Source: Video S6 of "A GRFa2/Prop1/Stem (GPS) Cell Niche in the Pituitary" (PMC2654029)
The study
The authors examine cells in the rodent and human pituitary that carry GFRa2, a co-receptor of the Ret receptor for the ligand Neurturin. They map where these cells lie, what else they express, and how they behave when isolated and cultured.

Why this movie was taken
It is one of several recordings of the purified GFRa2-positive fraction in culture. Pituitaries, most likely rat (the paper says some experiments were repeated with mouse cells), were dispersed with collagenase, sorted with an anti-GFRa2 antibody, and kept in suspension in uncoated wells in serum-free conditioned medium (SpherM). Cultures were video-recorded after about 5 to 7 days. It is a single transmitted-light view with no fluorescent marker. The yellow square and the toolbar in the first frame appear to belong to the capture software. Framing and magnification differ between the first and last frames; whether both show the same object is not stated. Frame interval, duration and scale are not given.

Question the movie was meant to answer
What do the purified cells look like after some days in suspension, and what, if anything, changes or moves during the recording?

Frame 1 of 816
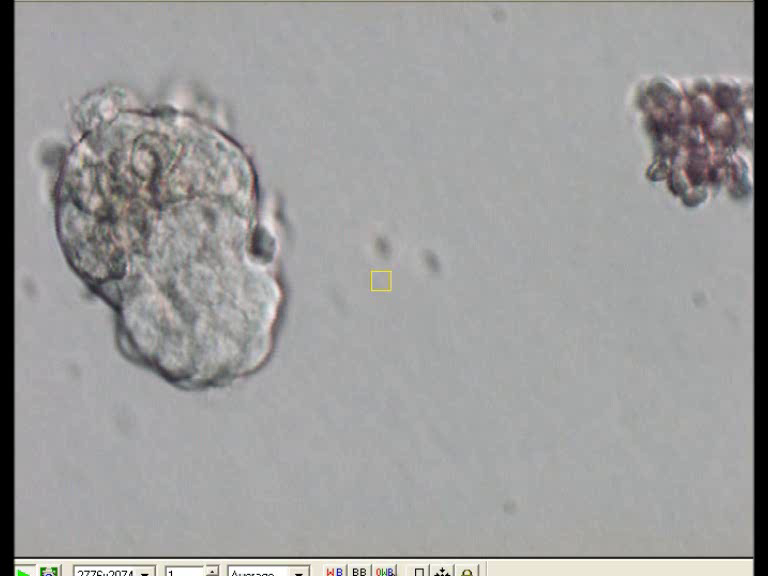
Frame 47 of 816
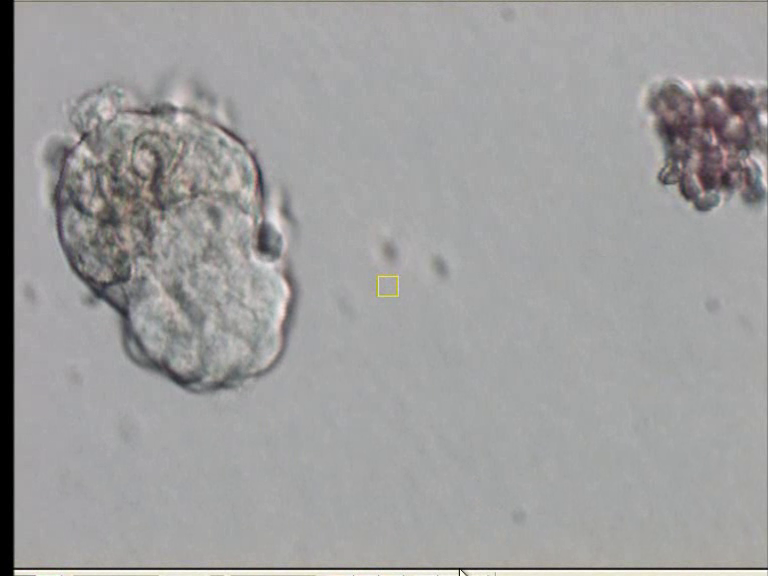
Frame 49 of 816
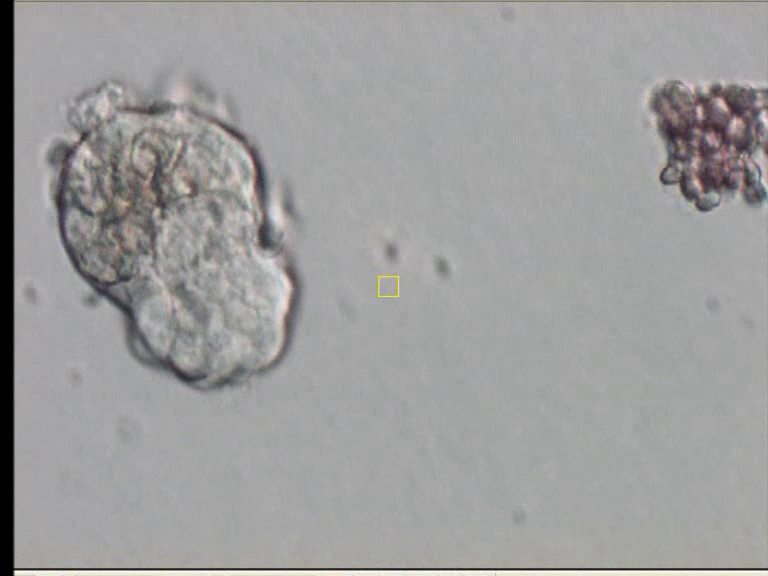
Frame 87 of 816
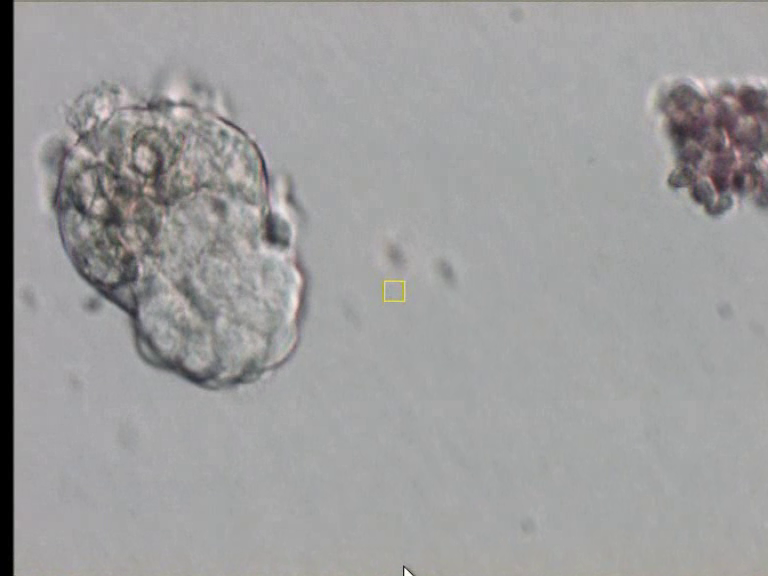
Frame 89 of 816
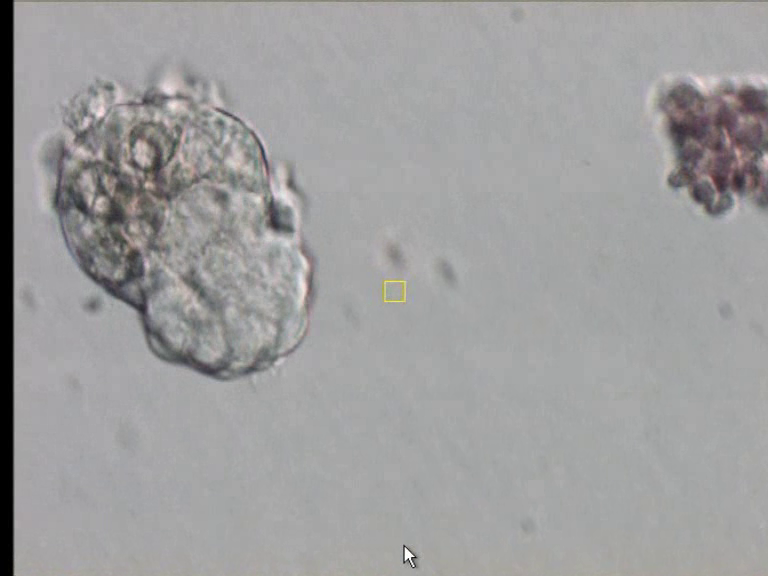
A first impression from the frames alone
One sense of rotation persists for about three quarters of a turn, even while the body rolls in depth. Seen: the paler lobe swings about the compartmented lobe in the same sense throughout, and different cells come into view between about 297 and 499. Inference: if the body turned completely over, a torque fixed to its surface would appear to reverse. It does not, so either the roll is partial, or nearness to the well floor sets the sense. A biased ciliary field is the leading motor; traction on the well and a local vortex remain possible. Isolated adult pituitary cells building a self-turning body would be notable.

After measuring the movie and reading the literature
A pituitary cell ball turns one way
One ball of cells grown from an adult pituitary turns about three quarters of a circle in a single direction while debris beside it stays still, but another ball in the same study turns both ways, so one-way turning is not a rule and its cause was not tested.

In this one movie the turning is real. The pale lobe goes from lower right through right, top and left to lower left, counter-clockwise on screen. A flow estimate that recovers known synthetic rotations was non-negative in 100 of 101 intervals, the exception being -0.03°. Finer sampling of the fast part gave +187.5° in 127 steps with none backward beyond 0.1°. The total is about 260° by flow and about 275-280° by eye by frame 761, so 'about three quarters of a turn' is fair. It is not display zoom: a red-cell-like cluster turned 0.2° while the body turned about 23°, though it leaves view before most of the turning, and two specks keep their bearing to frame 601. Turning is uneven, nearly stopping at 161-209.

The rule did not survive the other movies. Of two other recordings with a scorable free hollow body, S4 repeats one-way turning (+424°, 98% of 127 intervals) and S5 does not (+290° and -150°), with both senses visible by eye. That was the refuter named in advance. The S5 solid neighbour, measured identically, stayed at -2.6°. S4's solid partner turned +188° and then was lost by the tracker, so it is not counted either way.

The mechanical inference is also weak. A steady torque fixed to a free rigid body in slow viscous flow does not reverse as the body rolls: the axis is fixed in body and in space. One tilted axis explains both the spin and the new cells coming into view, without a wall rule (reasoning, not a 3D measurement; the axis was not reconstructed). The uneven rate and the S5 reversal show that a simple free rotor is not the whole story.

The cause is untested. Hair-like projections are visible and the authors caption this body 'Compact spheroid with cilia' and report moving spheroids, so cilia are the likely motor; but beating could not be resolved and no inhibitor, bead or staining test exists for this body.

The paper reports cilia and movement; in the passages and in Figures 4 and S3, which I opened, it gives no sense or amount of rotation. Nasal spheroids already spin by their cilia, airway bots have measured rotation tied to cilia placement, and Anthrobots circle persistently. What remains is one measured pituitary example of a known behaviour. Handedness cannot be judged from at most three bodies, one of which reverses.

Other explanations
1) Well floor or contact sets the sense or axis (about 15% as main cause). For: bodies near the bottom, uneven rate. Against: the S5 body turns both ways in the same kind of well. Untested directly. 2) Crawling traction (about 10%). For: stop-and-go. Against: uncoated well, cilia reported. No inhibitor. 3) Local vortex or drift (about 4%). Against: S6 cluster +0.2° (frames 1-240 only), S5 solid neighbour -2.6°; a vortex confined to the body is not excluded. 4) Zoom, pan or camera rotation (under 1%): specks and cluster do not rotate. 5) Cell migration within the body (under 1%): silhouette, debris and compartments sweep together.

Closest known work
Nearest: PMC5364668 (opened), human nasal spheroids whose 'ciliary movements made the spheroid spin around its own axis'. Same: free ciliated body spinning. Differs: airway; sense not given in passages read. Left as new: only that a pituitary spheroid does it, with a measured angle and sense in one body. PMC11888266 (opened): ciliated airway bots; rotation linked to cilia beat frequency and rotational speed measured; placement of active units changes motion. PMC10811512 (opened): Anthrobots from adult lung cells; circular motion most persistent (92.1% per 30 s). PMC2654029 (source): moving ciliated pituitary spheroids already reported. PMC11920404 (opened by keyword): abstract states Rathke's cleft cysts have ciliated lining; no motion passage found.

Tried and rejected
First flow script gave no output; rewritten and validated. Coarse sampling undercounted, redone at 2-frame steps. Beating map gave edges, capture stutter and cursor, no usable signal. Speck positions at 701 and 801 locked on other objects, discarded. S4 solid partner: +188° while beside the hollow body, then apparent backward turning (total +226/-53°), but comparing a check positions with the sheet in a check shows the tracker slipping off this body after about frame 1441, so its later values, including much of the -53°, are not used. My earlier reading that it turns passively by contact is inference only; it could be self-driven. S5 measurement stopped at frame 1459 of 1623 on time; its tracked positions match the sheet. S4 red cluster: +7.1° net, sum +24.7/-17.5°, small and noisy.

